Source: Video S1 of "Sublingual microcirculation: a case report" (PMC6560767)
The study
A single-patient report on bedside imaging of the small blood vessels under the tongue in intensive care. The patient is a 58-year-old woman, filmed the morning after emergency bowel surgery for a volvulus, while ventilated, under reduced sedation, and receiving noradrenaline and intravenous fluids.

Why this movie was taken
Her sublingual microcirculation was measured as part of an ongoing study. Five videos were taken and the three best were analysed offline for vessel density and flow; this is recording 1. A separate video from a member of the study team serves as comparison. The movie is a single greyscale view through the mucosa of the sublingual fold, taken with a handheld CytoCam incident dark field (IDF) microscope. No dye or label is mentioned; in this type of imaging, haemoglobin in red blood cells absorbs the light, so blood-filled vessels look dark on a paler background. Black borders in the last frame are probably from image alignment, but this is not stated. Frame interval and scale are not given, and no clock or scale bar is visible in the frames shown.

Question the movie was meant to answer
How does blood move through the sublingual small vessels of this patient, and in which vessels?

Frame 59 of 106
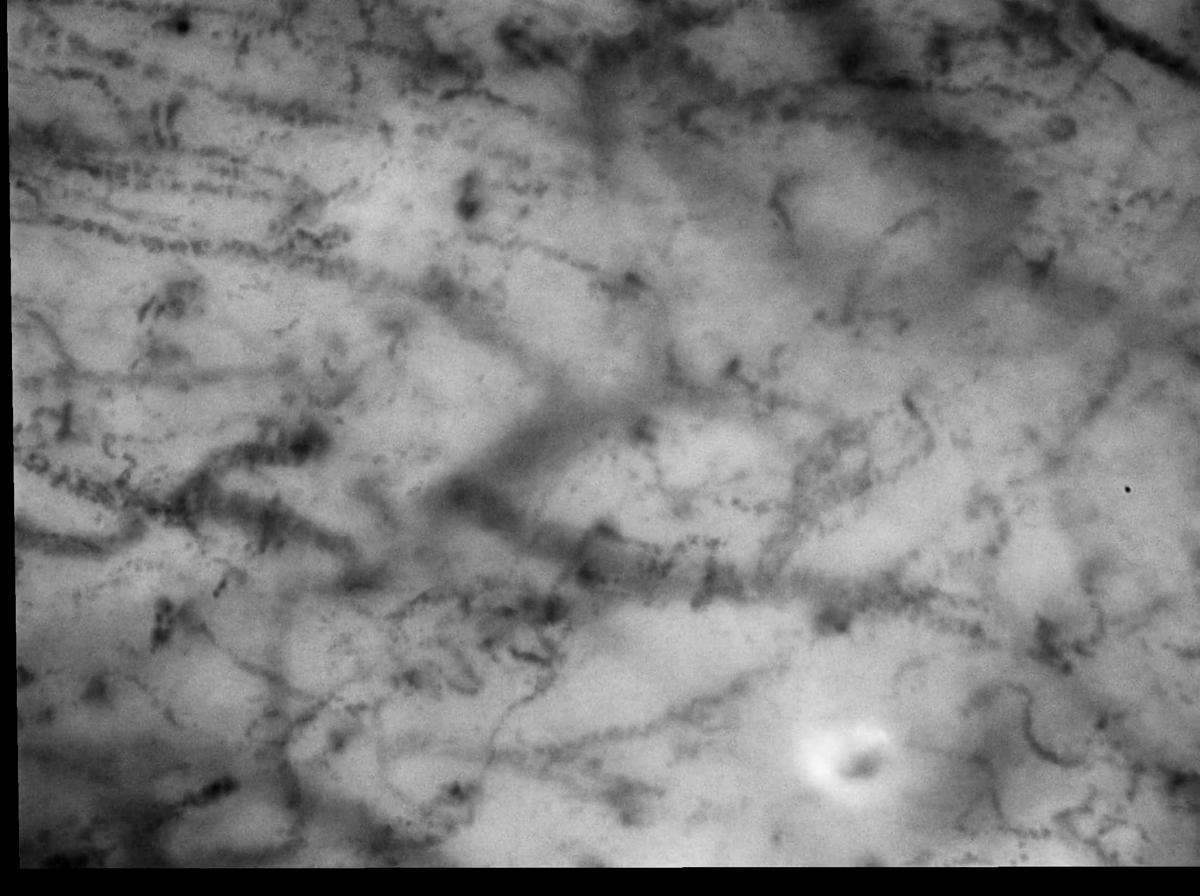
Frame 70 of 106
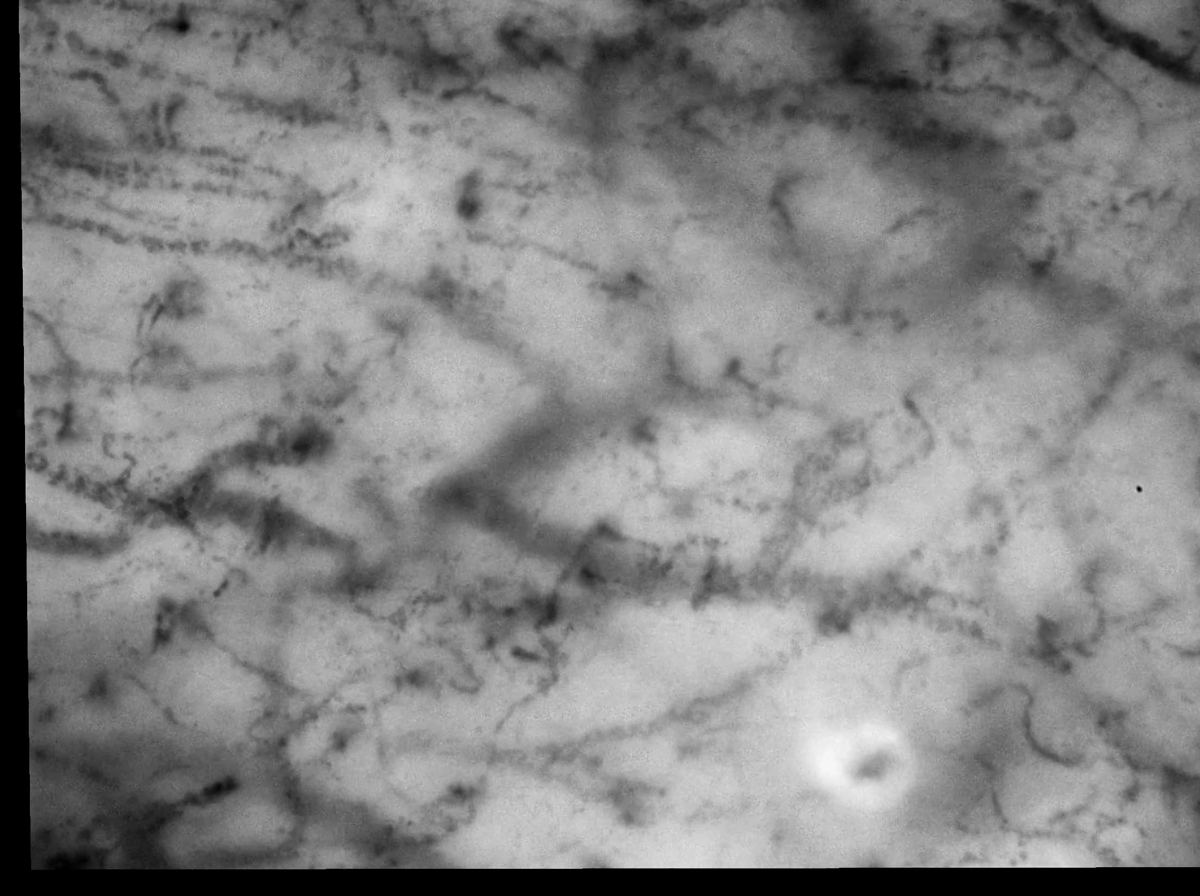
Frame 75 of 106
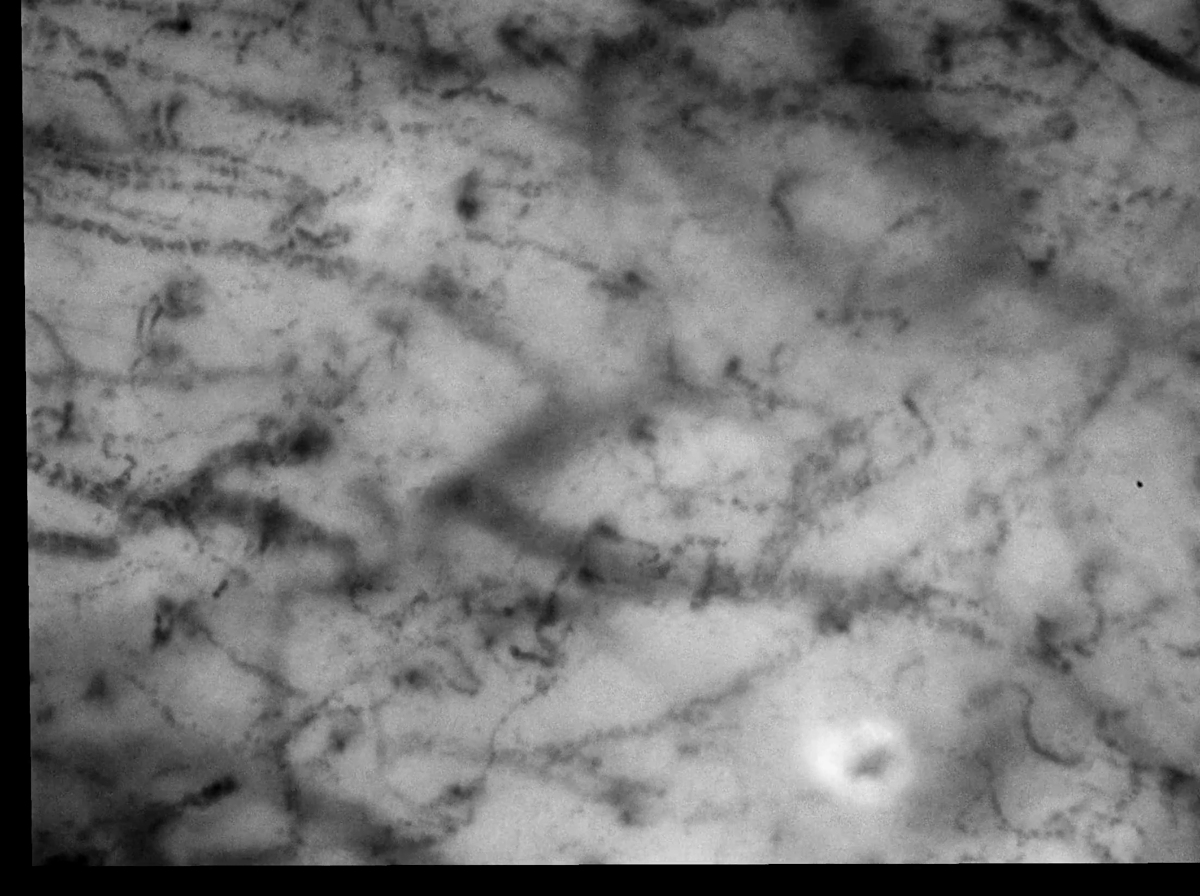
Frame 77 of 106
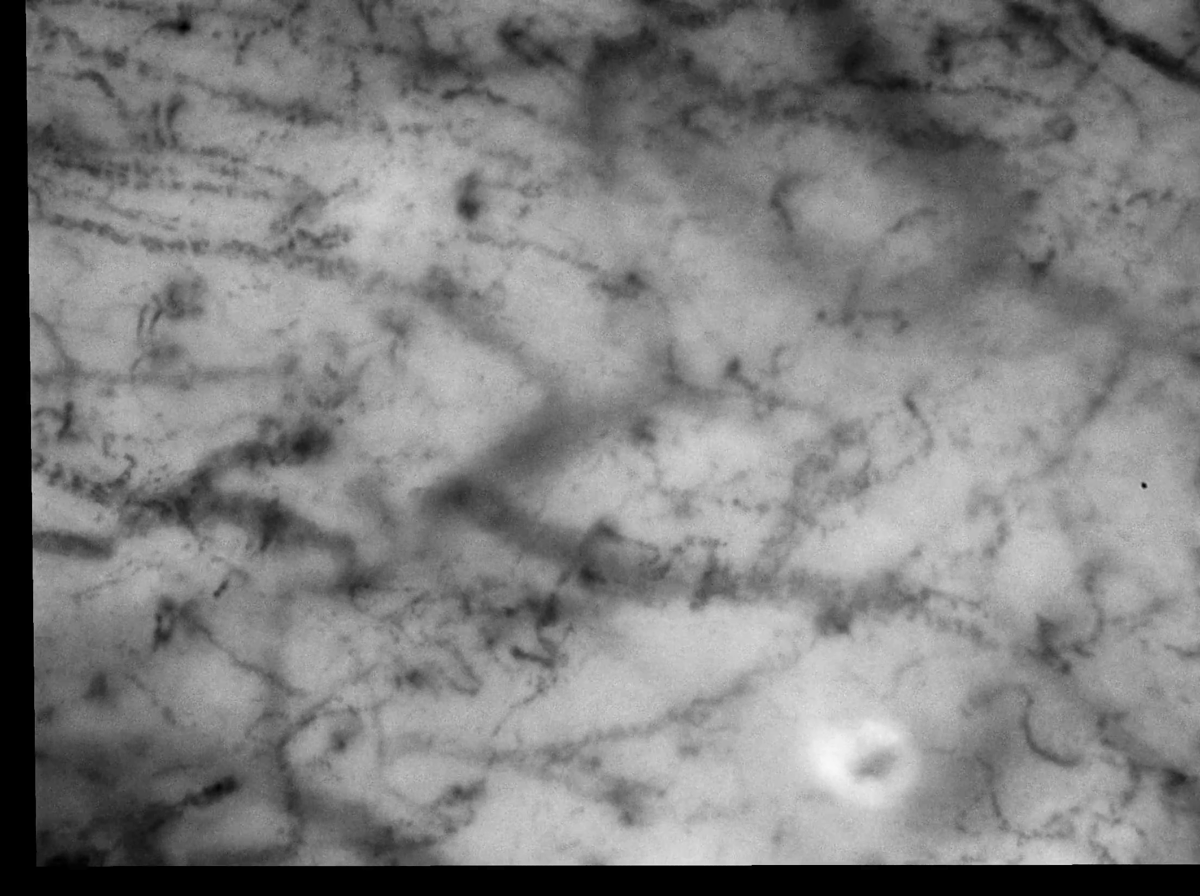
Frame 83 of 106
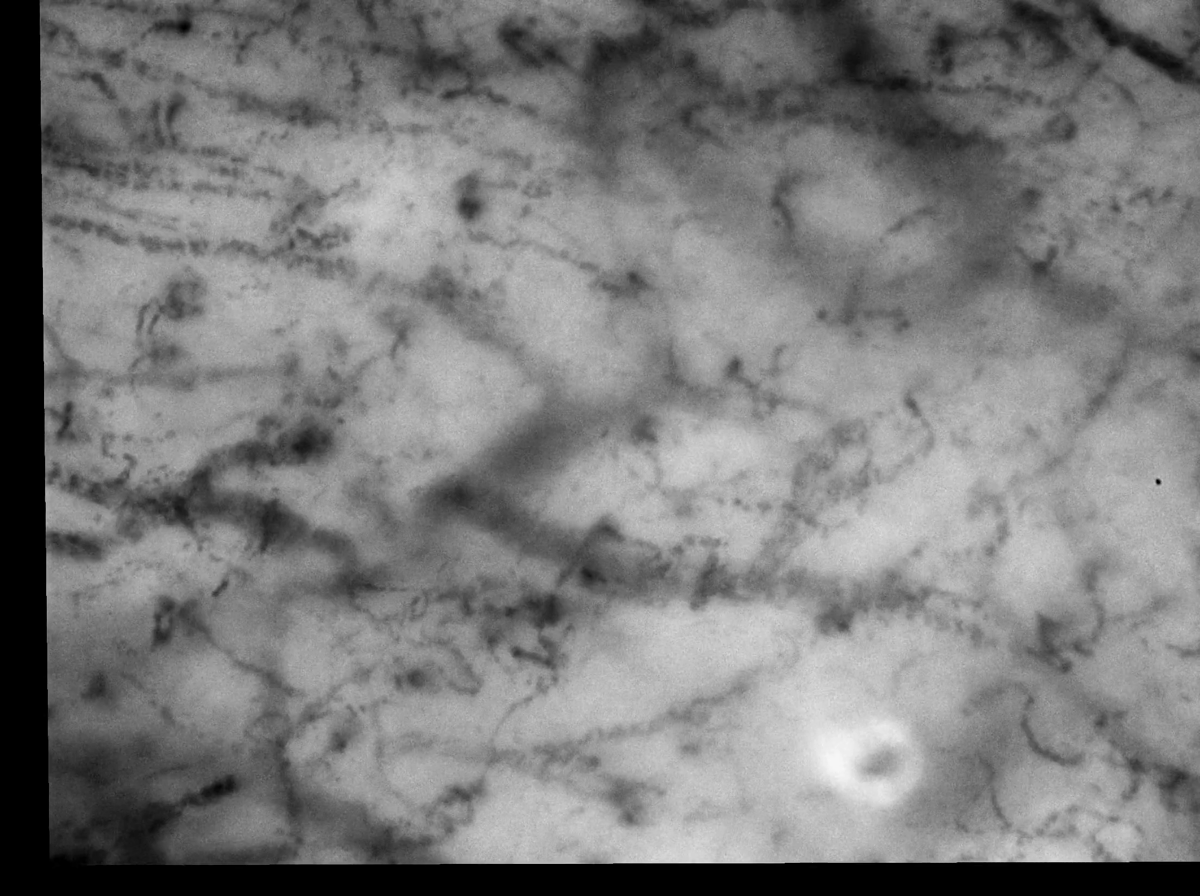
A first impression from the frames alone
A red-cell-free gap passes through a vessel several cells wide, between two batches of cells. Seen: the rear of the dark column moves away from the fork and becomes blunt (about 67-83). A pale stretch spans the whole lumen behind it, and a looser patch of cells follows from the fork and closes the gap by about 104. The fork's lower limb stays filled throughout. Known: plasma gaps are common in single-file capillaries, and branch points can partition cells and plasma unequally. Inference: a full-width gap in a wider vessel suggests that slow, aggregated blood leaves the junction in batches, or that plasma enters from an unseen side branch. Tissue downstream would receive red cells in pulses although the vessel stays open. The gap looks too long for a single white cell, but with no stated scale a train of white cells is not excluded.

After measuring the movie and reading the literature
Travelling clear gap in a slow tongue vessel
In one vessel of one critically ill patient, a nearly red-cell-free stretch appears just past a fork, drifts downstream across almost the full width of a vessel several cells wide, and closes as flow stalls; faster gaps also pass repeatedly through a narrower vessel in the healthy comparison film.

First, what could not be settled. Whether the gap is born at the fork is unproven, because a dark structure lies over it. Clumping of cells and plasma from a hidden branch could not be tested. Tail and front did not share one speed.

The observation itself holds: one clear gap, in one vessel, in one recording. Blood comes from the right limb, passes the fork and rounds a narrow bend into a darker column. At frames 53-56 a pale notch separates on the downstream side of the fork. It drifts over 40 px with the blood, is clearest at frames 77-78 (optical density 0.05, against about 0.76 ahead and 0.5 behind; noise 0.017), and is mostly closed by frame 104. The rear of the column is blunt, as described.

Three measurements temper it. The bend is habitually pale, at 0.27 or less in 27 of 27 sampled frames, so the deepest clearing lies where the vessel already looks faint. Some darkness stays along the upper wall, so 'full width' is approximate. And the gap lengthens from 10 to over 30 px and then shrinks, so it is not a fixed plug. 

Focus loss, compression and image alignment are unlikely: neighbours stay sharp, and residual shifts over these frames are up to 2 px. White cells are not excluded, but dense cells lie ahead and loose cells behind, the reverse of the packing described behind slow leukocytes.

The best reading is a plasma-rich interval in failing, intermittent flow. The feeding limb slows from about 0.8 to 0.2 px per frame as the gap stops and fills. Backwards, a pale trace reaches the overlying structure at about frames 44-52; the right limb beyond shows only partial stripes.

It is not clearly a sign of illness. In the one healthy movie about ten gaps, counted by eye, cross a junction-fed vessel 13 px wide, much faster. A match in a vessel as wide as 24 px could not be tested.

The paper does not describe the gap, but its Figure 3a colours this very bend orange for intermittent flow. Plasma gaps are routine in this imaging and are labelled in sublingual space-time diagrams in PMC9493019. Uneven partition of cells at forks is established. What remains new is the time course of a single gap in a rather wide vessel. Scale is inferred from the device's field.

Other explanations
1) White-cell train (about 0.07): PMC9493019 recognises slow leukocytes by red cells packed behind the bright band. Here the denser cells are ahead and the looser behind (OD 0.76 vs 0.5), and the gap triples in length; no cell outline seen. Not excluded.
2) Compression or focus loss (about 0.02): static neighbours keep sharpness (Laplacian variance 2.3-3.0 and 2.0-2.6 over f45-105), and the pale zone travels.
3) Registration or edge warp (about 0.02): residuals of up to 2 px in f60-106 against more than 40 px of travel. The black frame edge comes near the column's left end at f85-90, but not the gap.
4) Habitually pale, deeper or thinner bend making a weaker fluctuation look like a full gap (contributor, likely): supported by OD of 0.27 or less in 27 of 27 sampled frames; the moving edges from s=150 to 90 still need a real moving interval.
5) Gap imported from the right limb: partial stripes there (OD 0.31 at f40-44) move too slowly, and the deep gap at x335,y553 (OD 0.14, f28) is about 150 px too far upstream; the overlay prevents exclusion.
6) Plasma from an unseen side branch: cannot be tested; about 0.1 as contributor.

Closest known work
Nearest, opened: PMC9493019, IDF sublingual space-time diagrams with white bands assigned to plasma gaps or leukocytes in capillaries and postcapillary venules, in a critically ill patient. Same: modality, bed, travelling bright intervals. Different: no following of one gap from a fork. Its figures were not viewed. 
Also opened by passages: PMC4748457, intermittent flow is a standard score and frames are averaged to fill plasma gaps; PMC6584696, the same averaging; PMC5355999, aggregates partition unevenly at an in vitro bifurcation; PMC6750893, phase separation and fluctuating cell distribution in simulations and mouse cortex; PMC4512989, field of view only. 
Left as new: only the frame-by-frame course of one gap just past a fork in a vessel about 24 px wide.

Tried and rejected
Whole-frame swing search: motion of over 20 px in the healthy movie gave edge false positives. First healthy kymograph: drifted off the vessel, replaced in a check, whose automatic list of 53 frames is mostly the junction edge beyond x810 and was not used as a count. Fixed-threshold speeds: kept as contrary evidence but inflated at f66-76. Idea that the coarse branch switched off at f33 and changed the partition: dropped, because optical flow there is -0.15 (f30-45), -0.04 (f45-60), -0.33 (f60-75), -0.18 (f75-90) px/frame, the kymograph instead drifts the other way at f75-90, and early left-edge registration is poor.

